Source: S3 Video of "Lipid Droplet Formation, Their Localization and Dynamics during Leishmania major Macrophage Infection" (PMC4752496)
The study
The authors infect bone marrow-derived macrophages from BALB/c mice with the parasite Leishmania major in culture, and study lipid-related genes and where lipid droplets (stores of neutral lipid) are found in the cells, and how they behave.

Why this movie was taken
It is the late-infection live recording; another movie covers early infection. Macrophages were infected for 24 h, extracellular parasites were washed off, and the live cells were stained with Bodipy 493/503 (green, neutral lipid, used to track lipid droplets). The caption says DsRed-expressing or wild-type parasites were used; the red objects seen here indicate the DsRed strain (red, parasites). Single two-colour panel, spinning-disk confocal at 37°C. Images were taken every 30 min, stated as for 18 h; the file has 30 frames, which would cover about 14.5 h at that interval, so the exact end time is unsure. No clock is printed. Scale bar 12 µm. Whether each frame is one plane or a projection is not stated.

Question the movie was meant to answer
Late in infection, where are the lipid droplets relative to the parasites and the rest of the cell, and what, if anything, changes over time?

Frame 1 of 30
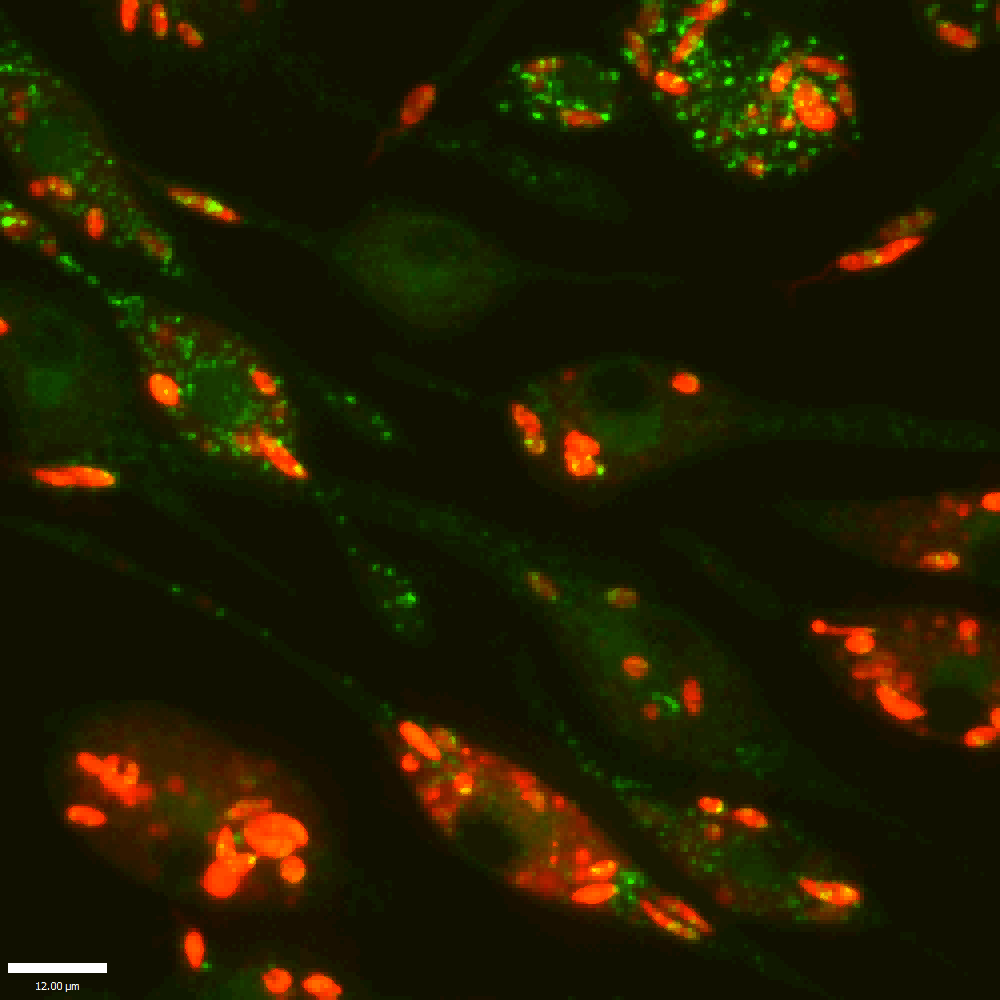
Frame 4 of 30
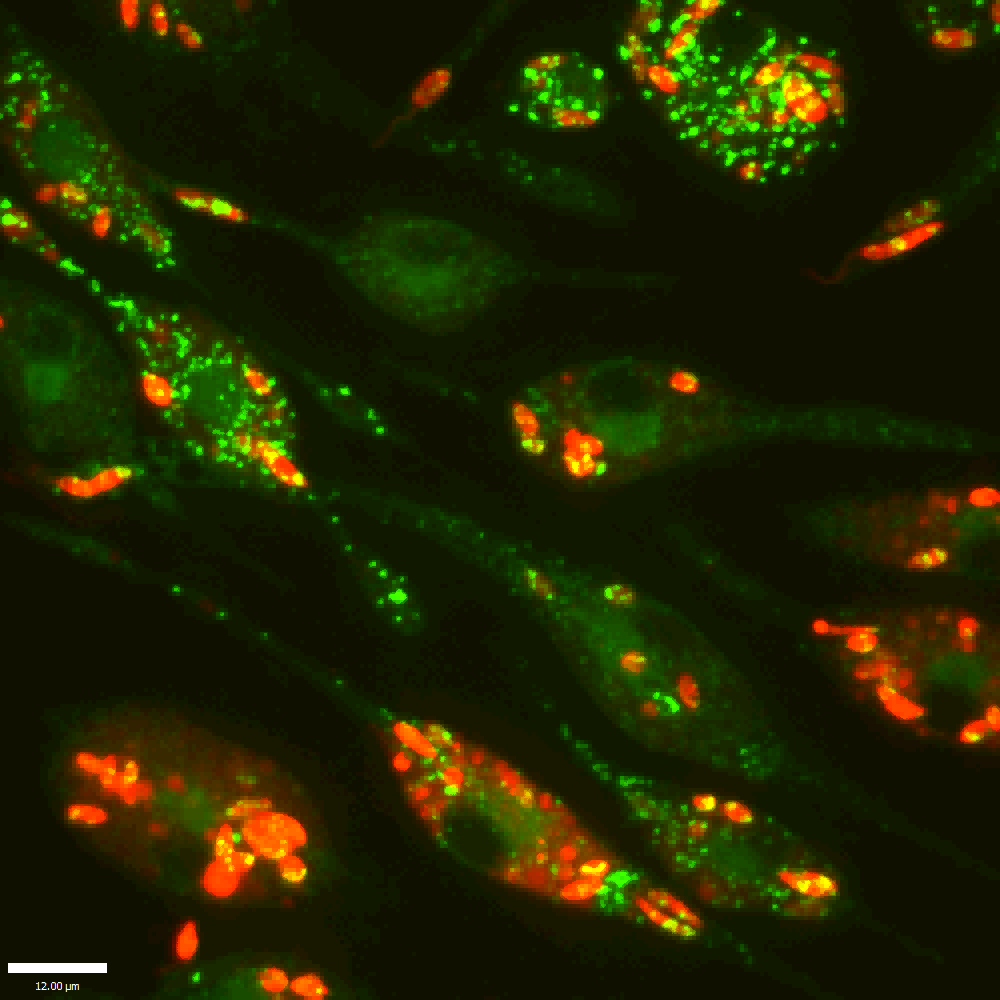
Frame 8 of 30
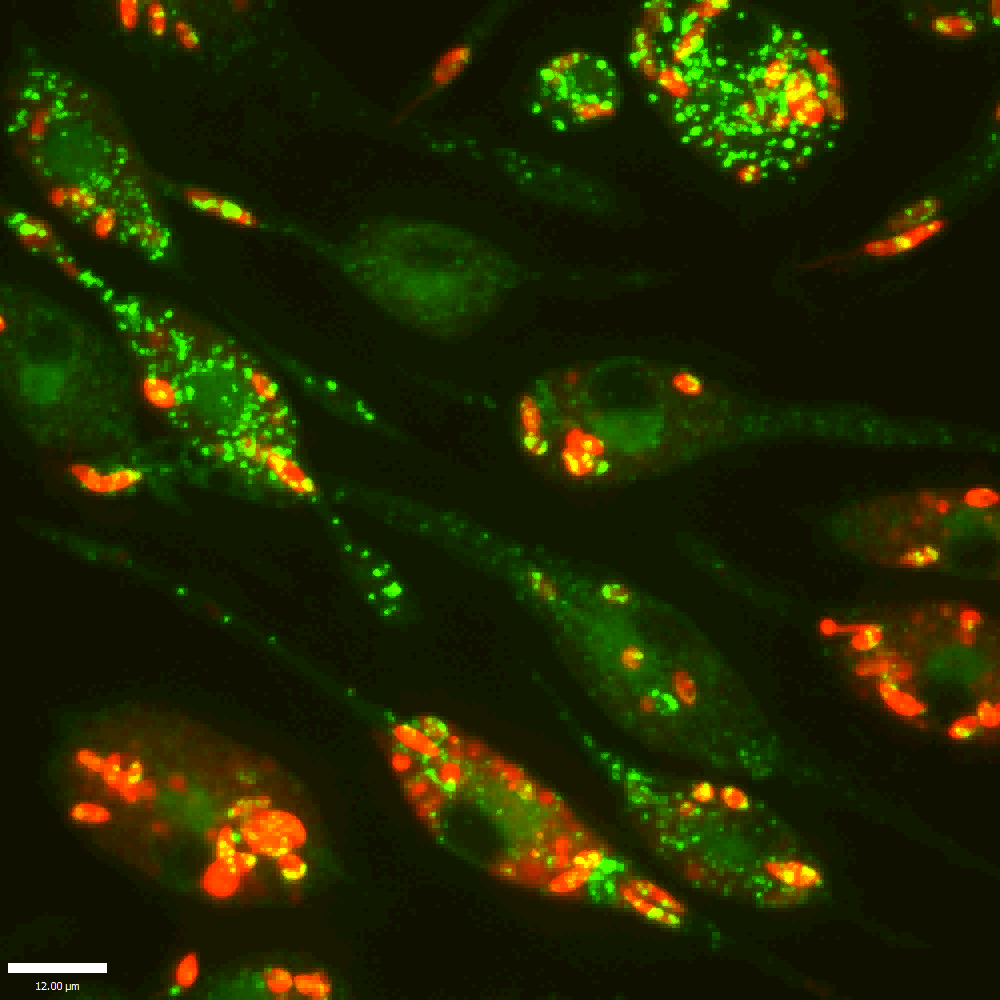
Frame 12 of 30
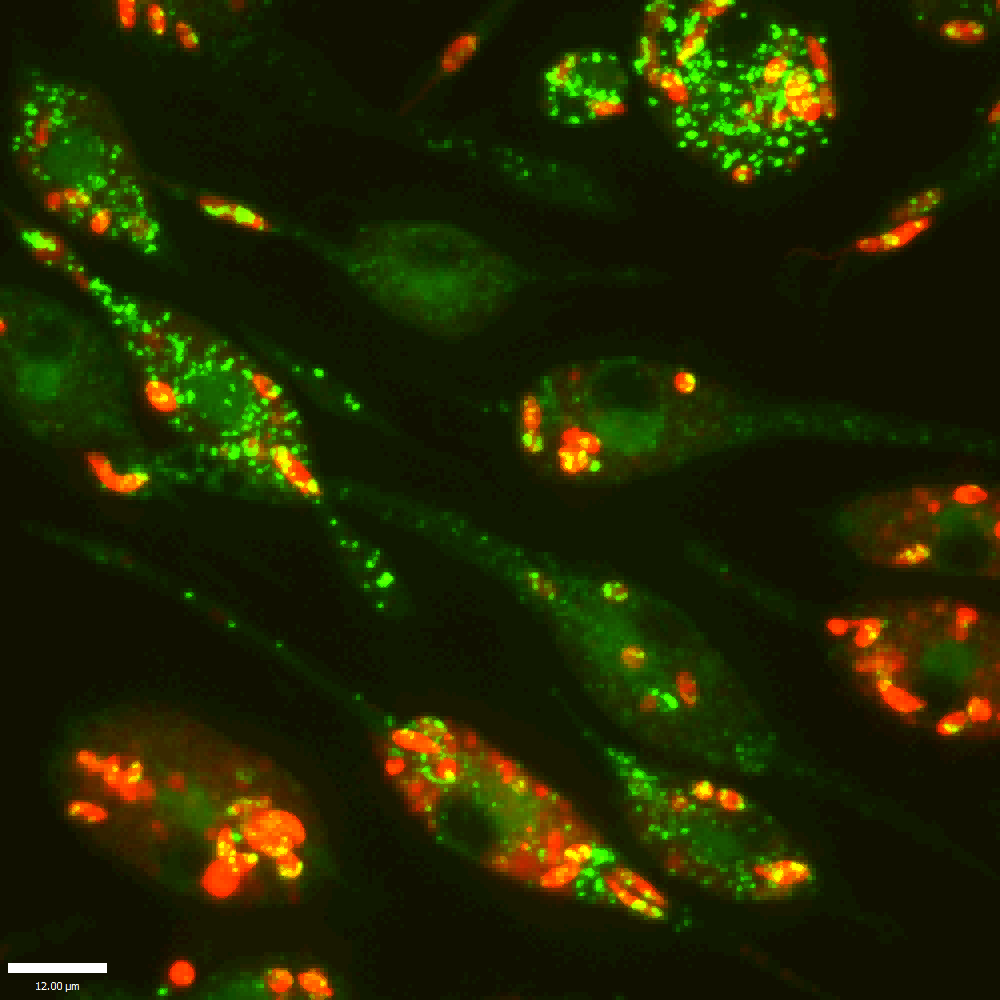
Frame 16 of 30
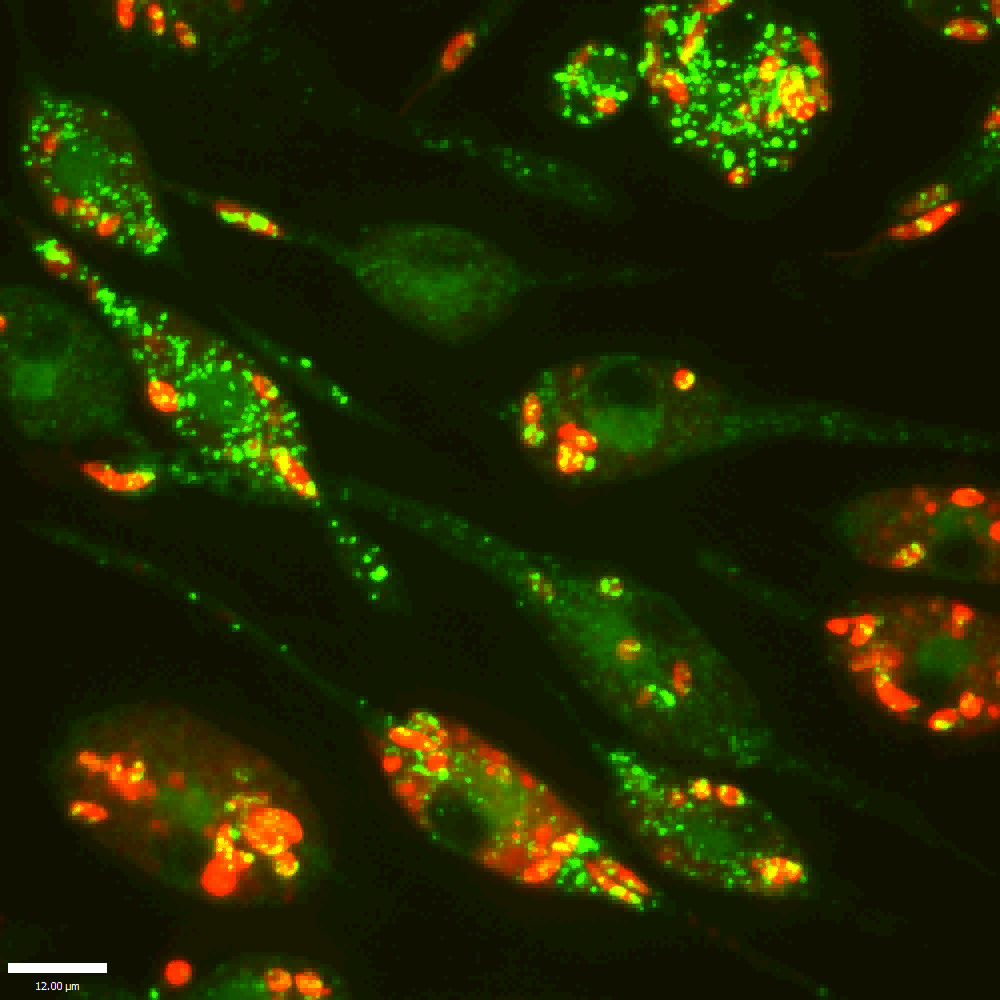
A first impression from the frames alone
One parasite appears to lose DsRed while its Bodipy cluster persists, unlike a neighbour in the same cell. In the frames, this parasite starts as a dim DsRed oval with a little lipid. By about frame 8 Bodipy spots surround a small DsRed remnant, and by frames 21-30 it is mostly a tight lipid cluster with little DsRed. Another parasite in the same macrophage, beside the central droplets, still shows a clear DsRed body at the end, and a third looks rim-like and mixed. General bleaching and dye uptake should affect all three in similar proportion, so a different fate is possible. Inference: the parasite may be dying or being digested, leaving a lipid-rich remnant, or host droplets may be gathering on its vacuole. The notes treat parasite-lipid pairs as stable and do not describe this divergence. The parasite was dim at the start, so a small focus offset plus dye uptake could mimic much of the change.

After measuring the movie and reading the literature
Parasite keeps its red body under lipid spots
A Leishmania parasite that seemed to lose its red marker while lipid gathered on it dims at about the same rate as three other parasites in the same cell; its bright green lipid spots mask a dim red body in the merged picture.

What cannot be tested comes first: there is no z-stack, viability reporter, vacuole marker or raw data, so whether this parasite is healthy, and why red dims in this cell, stays open. What can be tested is the claim itself: that one parasite of a lightly infected macrophage loses its DsRed while lipid stays, unlike its neighbours.

The lipid half is real. The parasite (T) gains Bodipy steeply in the first frames and keeps three or four bright spots to the end. It starts dim in red, about half as bright as the central parasite, while its lipid spots reach the green display ceiling. In the merge, green therefore masks it. In the red channel alone it is a whole body at frames 1, 8, 21 and 30.

The red half fails for this one target against three of three cleanly tracked neighbours. Raw red at the end is 78% of the start in T and 67-71% in the others. Raw values flatter T, because green leaks into red. With leakage estimated from droplets away from parasites, the four end at 66-68%. An extra 10% loss would have put T at 61%, and an implanted 70% loss gives a red pattern that copies the green, which is not seen.

Some results point the other way. T is the lowest of the four in 9 of 27 corrected frames and dips to 93% of the others at frames 19-21. A harsh, uniform correction makes that dip as large as 17 points before it shrinks to about 8. T's red area also shrinks, as it does in two of three neighbours. And this cell dims more than a rough field median, so bleaching alone is not proven; focus may contribute.

Movie S2 holds one parasite that visibly fades and splits into dim red pieces. T does not do this. S1 has no time axis.

What remains is small. T shortens, which could be tilt or rounding. Lipid courses differ: T keeps its lipid, the central parasite's band wanes and the right one has almost none. That is one cell, and tilt or focus could explain part of it.

The paper already plots mean lipid rising on parasites in this series (Fig 5C) and shows lipid in vacuoles and parasites (Fig 6). It does not follow DsRed in the passages and figures read. The nearest other live studies use no neutral-lipid stain or another species and lipid. I score this low: a merge-display artefact over a known lipid gain.

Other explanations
1) Death or digestion leaving a lipid remnant: for, T gains lipid, rounds and shrinks in red area; against, red body persists and dims like 3 of 3 neighbours, and the S2 break-up looks different. About 4%; death without DsRed loss is untestable here.
2) Focus change of the whole cell or of single parasites: fits this cell dimming more than the rough field median; not testable without z. About 30% as a contributor to the shared dimming.
3) T tilts or rounds up (for example towards the amastigote form): fits long axis 30 to 24 px with a steady short axis. Tilt and rounding cannot be separated; cause untested.
4) General dye uptake alone: explains the steep green rise of frames 1-5 across the field but not T keeping lipid while C wanes and R has almost none; tilt or focus could still cause that contrast.
5) Bleed-through hiding a red loss: tested with three uniform coefficients, green-poor pixels, a stepwise correction and implants. An end loss of 10% or more is unlikely with the stepwise correction; a harsh coefficient permits roughly 8 points at the end and up to 17 at f19-21. Clipped green prevents an exact correction.

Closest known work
Nearest: PMC4752496 (source, opened): same movie, mean Bodipy gain on DsRed parasites; does not report DsRed over time or differences between parasites, in the passages read. PMC3279510 (opened, passages): live L. major-DsRed2 amastigotes in tight vacuoles, growth and division, with Lysotracker; same parasite and live format, no neutral-lipid stain. PMC11981147 (opened, passages): L. amazonensis amastigotes take up host BODIPY-ceramide in live macrophages through VAPA; supports host lipid reaching parasites, but another species and lipid, and no DsRed loss in the passages read. PMC10795987 (abstract only): L. infantum has its own lipid droplets, so lipid on a parasite need not mean death. Left as new: only the unequal lipid course of parasites within one cell, seen in one cell.

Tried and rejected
Field-wide automatic tracks (39 blobs) jumped between crowded parasites, giving ratios up to 5.7; the 0.94 median over 19 smooth tracks is rough context only, but it counts against uniform bleaching. The N3 track merged into N1 and was dropped; N1 (0.91) and N2 (0.79), in the neighbouring cell, have clipped red so were not used as the reference. S2 tracks also hopped; only the parasite inspected by eye was used. D's fixed circle includes droplets. The uniform 0.30 bleed coefficient comes from clipped spots and over-corrects unclipped green, where the ratio is 0.08-0.10. No repeated frames: smallest frame difference 1.42. The file is enlarged and display-clipped (1-1.8% red, up to 0.8% green pixels).

